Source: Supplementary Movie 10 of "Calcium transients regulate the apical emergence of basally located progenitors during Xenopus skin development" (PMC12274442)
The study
The authors examine the role of intracellular calcium when progenitors lying beneath the embryonic Xenopus laevis skin, mainly multiciliated cells (MCCs), insert into the overlying epithelium. They use live imaging, drugs and genetically encoded tools.

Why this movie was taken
It is a drug experiment on calcium and actin in MCCs. A stage 21 embryo was filmed by confocal microscopy immediately after thapsigargin, a drug used to manipulate intracellular calcium, was added to the medium. Both reporters are driven by the MCC-specific a-tubulin promoter. Left panel: atub:GECORED, a calcium indicator (brighter when calcium rises). Right panel: atub:UtrGFP, which marks F-actin. The panels appear to show the same field in inverted grey, so darker means more signal. The printed clock runs from 0 to 1470 s over 50 frames, about 30 s apart. No scale bar is visible in the frames seen. No untreated control is shown in these panels.

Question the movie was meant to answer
What happens, if anything, to the calcium and F-actin signals in MCCs over time after thapsigargin is added?

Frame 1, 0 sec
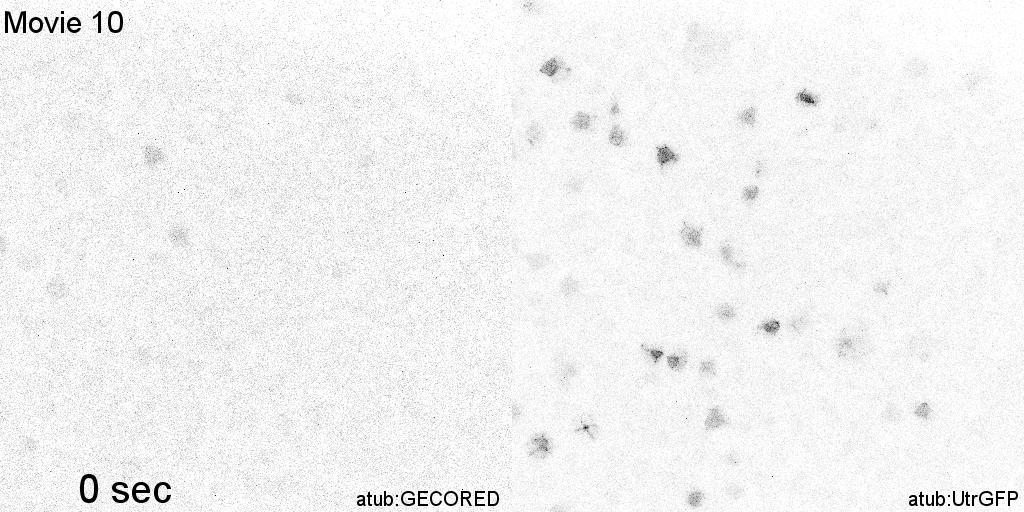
The multiciliated cells (MCCs) in this stage 21 skin are at or near the age when, in Xenopus, they move up from the inner layer, wedge between outer epithelial cells at their junctions, and open an apical surface. Other work shows that MCC precursors use actin-rich filopodia to pull on and probe the vertices of the overlying epithelium (PMC9616887), and an apical actin network later helps open the new surface. Calcium could tune both through actin regulators and myosin. Thapsigargin tests that link: it blocks SERCA, the pump that returns calcium to the ER, so ongoing leak should raise cytosolic calcium while emptying the store, and the empty store can then trigger entry across the plasma membrane (PMC10083721).

At the start, GECO-RED is clear in only two MCCs, which match cells in the Utrophin panel; the others lie at or barely above background. Cytosolic calcium is therefore probably low in most cells, although dim signal could also reflect low reporter expression, and the two brighter cells may simply carry more reporter. UtrGFP shows scattered MCCs with F-actin already assembled, some angular or with short pointed extensions, consistent with cells probing between their neighbours. Others are faint and blurred, probably because they lie deeper or express less reporter. With the drug just added, this frame is the closest available baseline, though not a true pre-drug one.

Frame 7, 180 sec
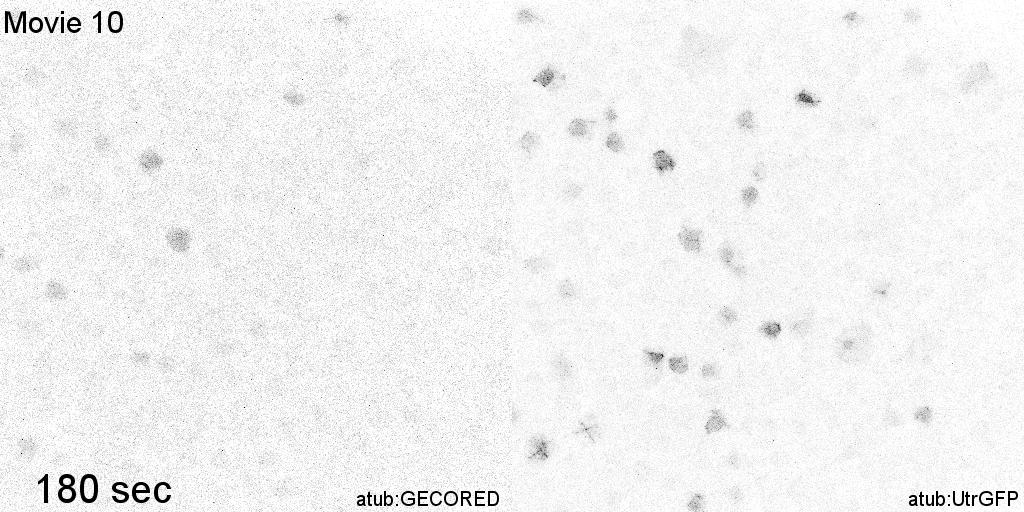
Cytosolic calcium is beginning to rise in the MCCs, as expected if ER leak is no longer balanced by SERCA uptake. GECO-RED changes little for the first minute or so, then strengthens from about 120 s: the two MCCs already visible become clearly brighter, and several others emerge from background. This gradual, scattered rise fits slow store leak, perhaps with store-operated entry beginning. Cells differ in strength, which may reflect drug access, store content or reporter level.

F-actin does not rise with calcium; it thins slightly. UtrGFP density falls by about 10% in the typical MCC, and of 18 followed, 12 lose more than a tenth and none gains that much. Because the two reporters move in opposite directions, a focus shift alone is unlikely to explain the calcium rise, although tissue at the curved edge of the field is coming into view, so depth is changing somewhat. Outlines stay largely angular. One brightly labelled MCC looks more rounded, and a star-shaped one loses its dense centre within the first minute, before the clear calcium rise, so that change could be normal protrusion turnover. Early actin loosening under rising calcium, bleaching or a small depth change could each explain the general dip.

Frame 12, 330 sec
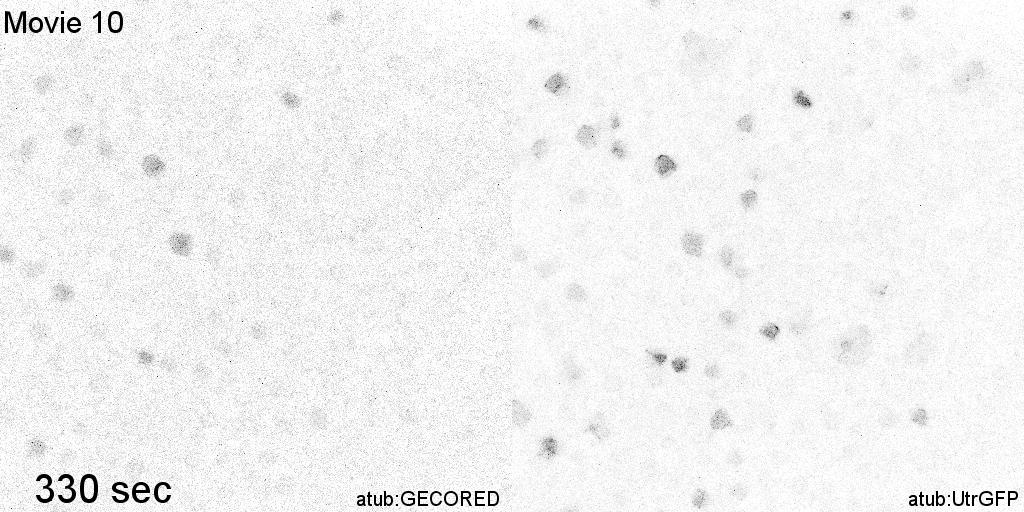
Cytosolic calcium keeps climbing and the rise spreads to more MCCs, as expected while SERCA remains blocked; store-operated entry may be helping to sustain it. Several cells barely detectable at 180 s now stand out in GECO-RED, and the two earliest responders climb only a little further. The cells rise gradually, without obvious spikes, though brief ones could fall between frames.

F-actin reaches its lowest point and starts to turn. UtrGFP density in the typical MCC falls to about 80% of its starting level near 300 s, with 14 of 18 cells down by more than a tenth. Several MCCs also lose pointed extensions and become compact: one sheds its lateral points by about 300 s, the star-shaped cell's arms blur away, and a cross-like actin pattern in its neighbour condenses. A bright MCC shows a clearer cortical rim as its centre thins. One MCC already goes the other way, contracting from a diffuse patch into a denser body after about 270 s. Calcium-driven actin disassembly followed by actomyosin tension could produce this order, though a focal shift or normal turnover could contribute.

The MCCs also draw closer together, by about 4% across the field and 2% along the other axis, suggesting tissue contraction, although embryo movement or changing curvature could do the same.

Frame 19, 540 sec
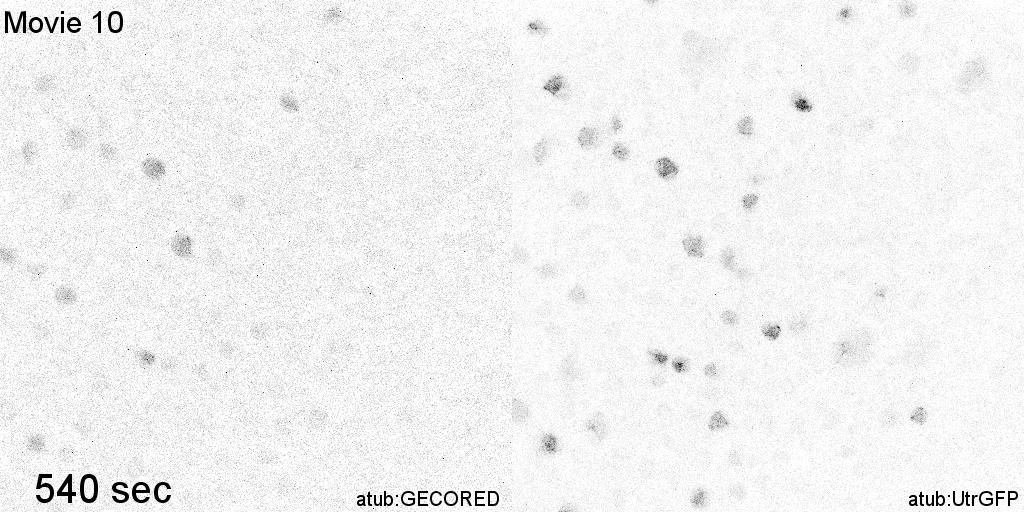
Cytosolic calcium has levelled off in most MCCs, but cells now begin to diverge. Few if any new responders appear in GECO-RED; one of the two strongest cells still creeps upward, the other is flat, and a small wedge-shaped MCC that peaked near 450 s has begun to decline. With SERCA blocked, each level is probably set by its own balance of ER leak, any store-operated entry and extrusion across the plasma membrane, so cells can settle or decline at different times.

F-actin recovers from its earlier dip across much of the group. UtrGFP density returns to roughly its starting level, with 12 of 18 MCCs more than a tenth above their 300 s low. The strongest change is in one brightly labelled MCC near the upper edge of the group, which becomes compact and about 50% denser, mostly between 330 and 480 s, consistent with local actin assembly or cortical contraction. The diffuse MCC beside the calcium-declining wedge also condenses. Another loses its distinct cortical rim as its signal spreads across a still angular cell face. The general recovery runs while calcium is no longer rising, so actin may follow calcium with a delay, though a return toward the original focal depth could add to it.

Cell spacing changes little, by about 1% along one axis, giving little further support for tissue contraction.

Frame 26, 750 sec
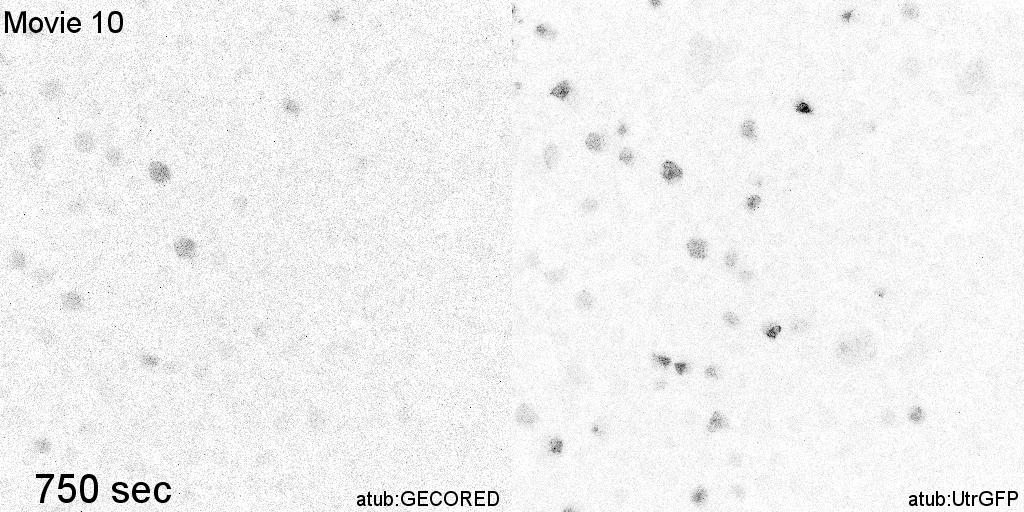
Calcium holds in some MCCs and falls in others, while F-actin densifies in most. The two strongest GECO-RED cells stay bright, but the small wedge-shaped MCC has lost nearly half of its rise and several weaker cells fade. Because the brightest cells do not fade, bleaching is unlikely to explain the steeper declines; those cells are probably emptying their store and extruding calcium faster than it enters. In HEK-293 cells too, thapsigargin gives a calcium transient shaped by ER leak, entry and clearance (PMC10083721).

UtrGFP density rises by more than a tenth in 10 of 18 MCCs over this interval, taking the typical cell slightly above its starting level while its actin-rich area shrinks by about a tenth. The densest cell condenses further, the MCC beside the calcium-declining wedge sharpens into a compact wedge of its own, and a diffuse cell near the lower edge of the group shrinks to a small spot. Another sharpens its rim. Cortical actomyosin contraction or reinforcement is probable, though a depth shift could sharpen outlines. The densest actin cell gains no GECO-RED, so calcium level at this moment does not predict its actin response.

MCCs on opposite sides of the field again draw together, by roughly 2%, reviving the idea of mild tissue contraction; embryo bending remains possible.

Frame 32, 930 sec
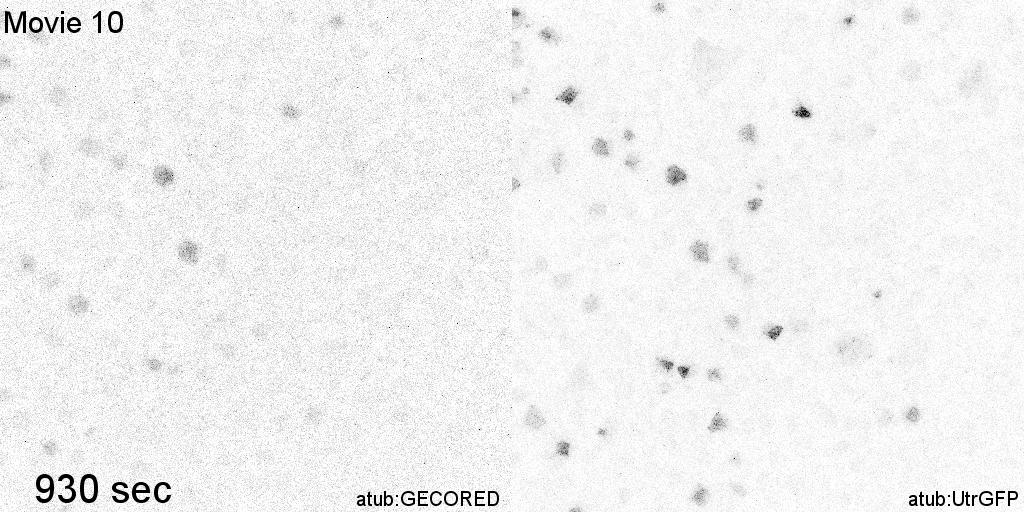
F-actin density in the MCCs reaches its high point while calcium holds in the strongest cells and ebbs slowly in weaker ones. The two brightest GECO-RED cells stay level, so leak and any calcium entry probably still balance extrusion there; the declining wedge-shaped MCC pauses at about half of its rise. Faint cells at the left margin drift into view rather than respond anew.

UtrGFP density now stands about 15-20% above its start and 40% or more above the 300 s low in the typical MCC; 13 of 18 exceed their start by more than a tenth. Because GECO-RED is slightly falling over the same period, a simple shared focus gain does not easily explain this. The cell whose rim had sharpened by 750 s fills in to a solid wedge, and a notched bright MCC becomes a more even, blunt triangle. The rim was therefore transient; actin may be shifting from cortex to medial-apical meshwork, though a small depth change would look similar. The densest cell stays dense, and several MCCs remain angular or gain small corners, so they are not simply rounding up.

The MCCs also continue to converge, by about 3% across the field and 1% along the other axis. This strengthens the case for tissue contraction, possibly from calcium-driven actomyosin in MCCs or their unlabelled neighbours, but embryo bending remains possible.

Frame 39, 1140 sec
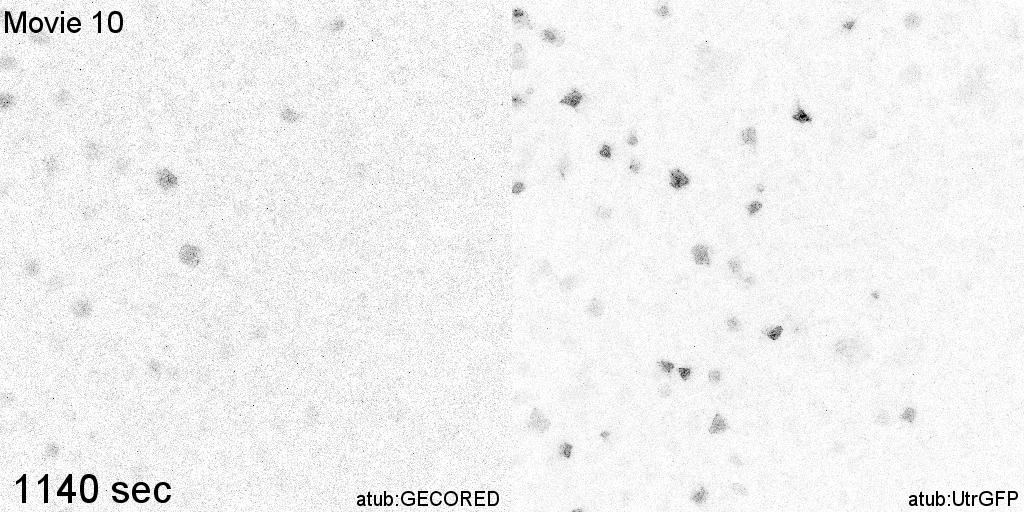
The general actin gain has levelled off, and change now comes from individual MCCs. The two strongest GECO-RED cells hold nearly steady, but the wedge-shaped MCC has dropped most of the way back to its starting level while its UtrGFP barely changes, so raised calcium is not needed from moment to moment to keep its F-actin.

The clearest event is in one MCC with a broad, diffuse UtrGFP patch: from about 1020 s it condenses, and by 1140 s it is a compact wedge about 70% denser and a quarter smaller than at 930 s. Its close neighbours barely change, arguing against a field-wide focus shift, though this cell alone could move in depth. Its GECO-RED, raised minutes earlier, shows no new increase; delayed actomyosin contraction is a plausible cause. The densest actin cell becomes a sharper-cornered triangle and, by about 1110-1140 s, begins to extend a thin, faint actin process from one corner. Another bright MCC grows more diamond-shaped. These cells may be pulling on, or being shaped by, neighbouring junctions.

The MCCs converge by roughly another 2% across the field and about 1% along the other axis, consistent with continuing tissue contraction, although embryo bending remains possible.

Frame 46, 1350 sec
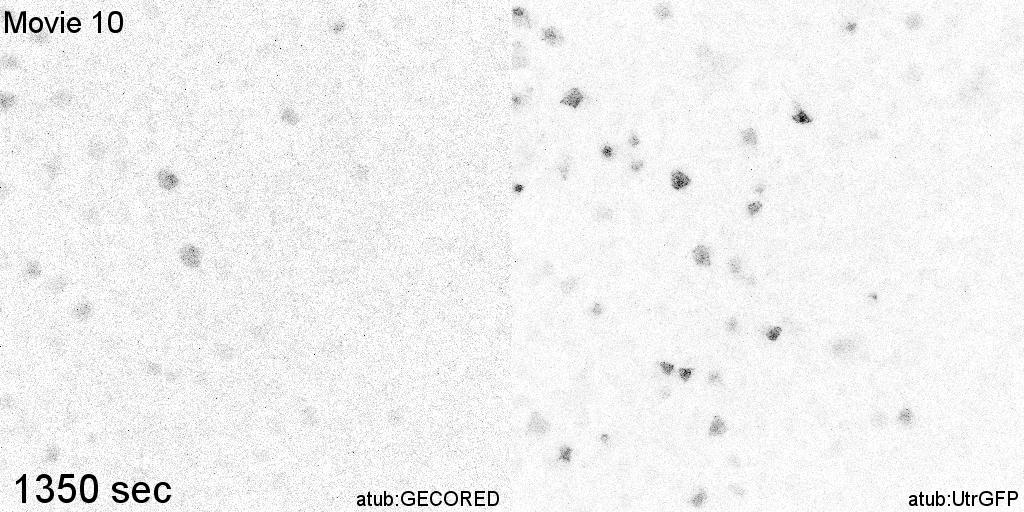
Calcium divides the MCCs further: the two main GECO-RED cells hold nearly steady with no new wave of responders, while the wedge-shaped MCC is back at its starting level and a neighbour of the recently condensed cell is fading toward its own. The wedge keeps its UtrGFP, so its loss of GECO-RED is probably a real fall in calcium; the second cell dims in both reporters and may be leaving focus.

F-actin compaction continues in a few cells. One MCC at the left margin condenses its UtrGFP into a small, dense spot by about 1290 s. A diffuse MCC near the lower left of the group also begins shrinking to a more compact spot, and the wedge formed at 1140 s tightens to a dot. These repeat the earlier pattern without a matching GECO-RED rise, consistent with delayed actomyosin contraction, although depth shifts remain possible. Other cells differ: one bright MCC broadens into a four-sided shape with short points, and the densest stays triangular while its thin process persists. Across the group, UtrGFP density no longer rises, so compaction is local at this stage.

Convergence across the field slows to about 1%, with no shortening along the other axis, so this interval adds little support for tissue contraction.

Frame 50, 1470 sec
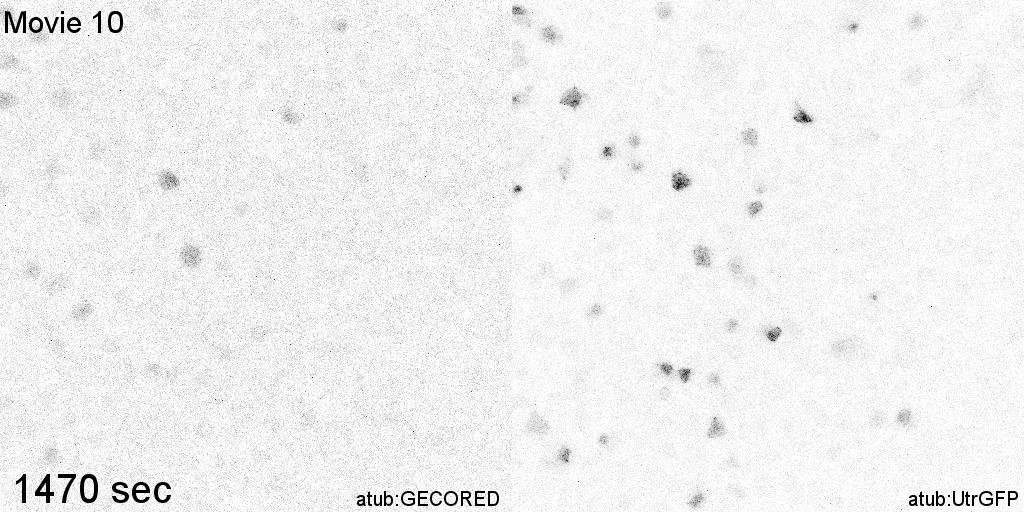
The MCCs end the movie with mixed calcium levels. The main GECO-RED cells remain well above their start, but across 14 responders only a little over half of the average rise is left, and two are back at baseline, one of them dimming in both reporters. There are no clear new responders or spikes. With SERCA still blocked, this spread probably reflects cell-to-cell differences in store content, entry and extrusion.

F-actin keeps remodelling in both directions. The thin process on the densest MCC, present since about 1110 s, grows clearer up to the last frame, while the strongest calcium cell becomes compact and about 10% denser. Protrusion and compaction therefore coexist under thapsigargin, probably through a local balance of actin assembly and myosin tension. MCC spacing does not change, so convergence has stalled although calcium remains high in some cells.

Overall, calcium rises within minutes and then declines at different rates, while F-actin first dips, then densifies in most MCCs between about 330 and 930 s, and afterwards changes cell by cell. That order is compatible with calcium acting upstream with a delay, but without an untreated control in this movie, normal insertion behaviour or depth change could explain some of the actin changes.

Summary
MCC progenitors at this stage are expected to use F-actin to probe overlying epithelial junctions and then open an apical surface. Thapsigargin blocks SERCA, so ER calcium leak should raise cytosolic calcium and store-operated entry may sustain it. GECO-RED is clear in only two MCCs at first, strengthens from about 120 s, and involves more cells by 330 s. The average over 14 responders roughly doubles by 450 s, then eases until a little over half of the rise remains at 1470 s. The two strongest cells lose little, whereas two fall back to baseline.

F-actin changes in phases. UtrGFP density falls by about 20% in the typical MCC by 300 s, with loss of some pointed extensions. It then rises in most cells until about 840-930 s, ending that phase 15-20% above the start while the actin-rich area shrinks by roughly a tenth. Later changes are individual: one cell condenses abruptly after 1020 s, one at the left margin after 1110 s, and the densest cell extends a thin process from about 1110 s. Calcium-driven actomyosin contraction could explain the compaction, but depth shifts and normal insertion could contribute. MCCs also draw closer together until movement slows near the end.

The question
After thapsigargin, calcium in the visible MCCs rises within minutes; it stays high in some and declines in others. The rise is fairly clear: comparing 0 with 330 s, one MCC strong in UtrGFP goes from barely detectable to obvious in GECO-RED while its UtrGFP dips, so focus alone cannot explain it. Bleaching is unlikely to explain the steepest declines, because neighbouring bright cells hold. F-actin dips and then becomes denser: 13 of 18 followed MCCs exceed their starting density by more than a tenth at 930 s, and 17 of 18 exceed their 300 s low by that much. Two things limit the causal reading. Tissue at the curved edge comes into view over the same minutes, so depth is changing, and there is no vehicle control or pre-drug baseline. In Movie 11 of the same study, with the same kinds of reporter and no drug named in its frames, UtrGFP stays level or fades slightly over 1480 s; this favours a drug effect but is not a matched control.

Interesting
1. Calcium and actin are poorly matched cell by cell. A wedge-shaped MCC raises GECO-RED until about 450 s and is back at its starting level by about 1350 s, yet keeps its UtrGFP, and the size of the early calcium rise does not predict the later actin gain among the MCCs followed. Actin may respond to an early calcium trigger with a delay, or depend on insertion stage. Confidence is moderate, because reporter levels vary. In other work, induced calcium bursts contract MCC apical surfaces immediately, followed by relaxation, through non-muscle myosin (PMC11942550), so a slow sustained rise may act differently. Test with ratiometric calcium imaging, apical-junction labelling and myosin inhibition.

2. The MCCs converge by about 11% across the field and 6% along the other axis, mostly between 180 and 1140 s, and by a similar fraction in each part of the field. The even shrinkage fits epithelial contraction, perhaps because thapsigargin also raises calcium in unlabelled cells, but a flattening or bending embryo is possible. I am confident of the convergence but not its cause. Test with membrane-labelled stacks, vehicle controls and myosin inhibition.

3. One star-shaped MCC loses its arms by 330 s and is a small spot by 750 s, while the densest actin cell grows a thin process from about 1110 s that is still strengthening at the end. Thapsigargin may favour retraction or extension depending on junctional contact. Confidence is low. Test with fast three-dimensional imaging and calcium uncaging in single MCCs.

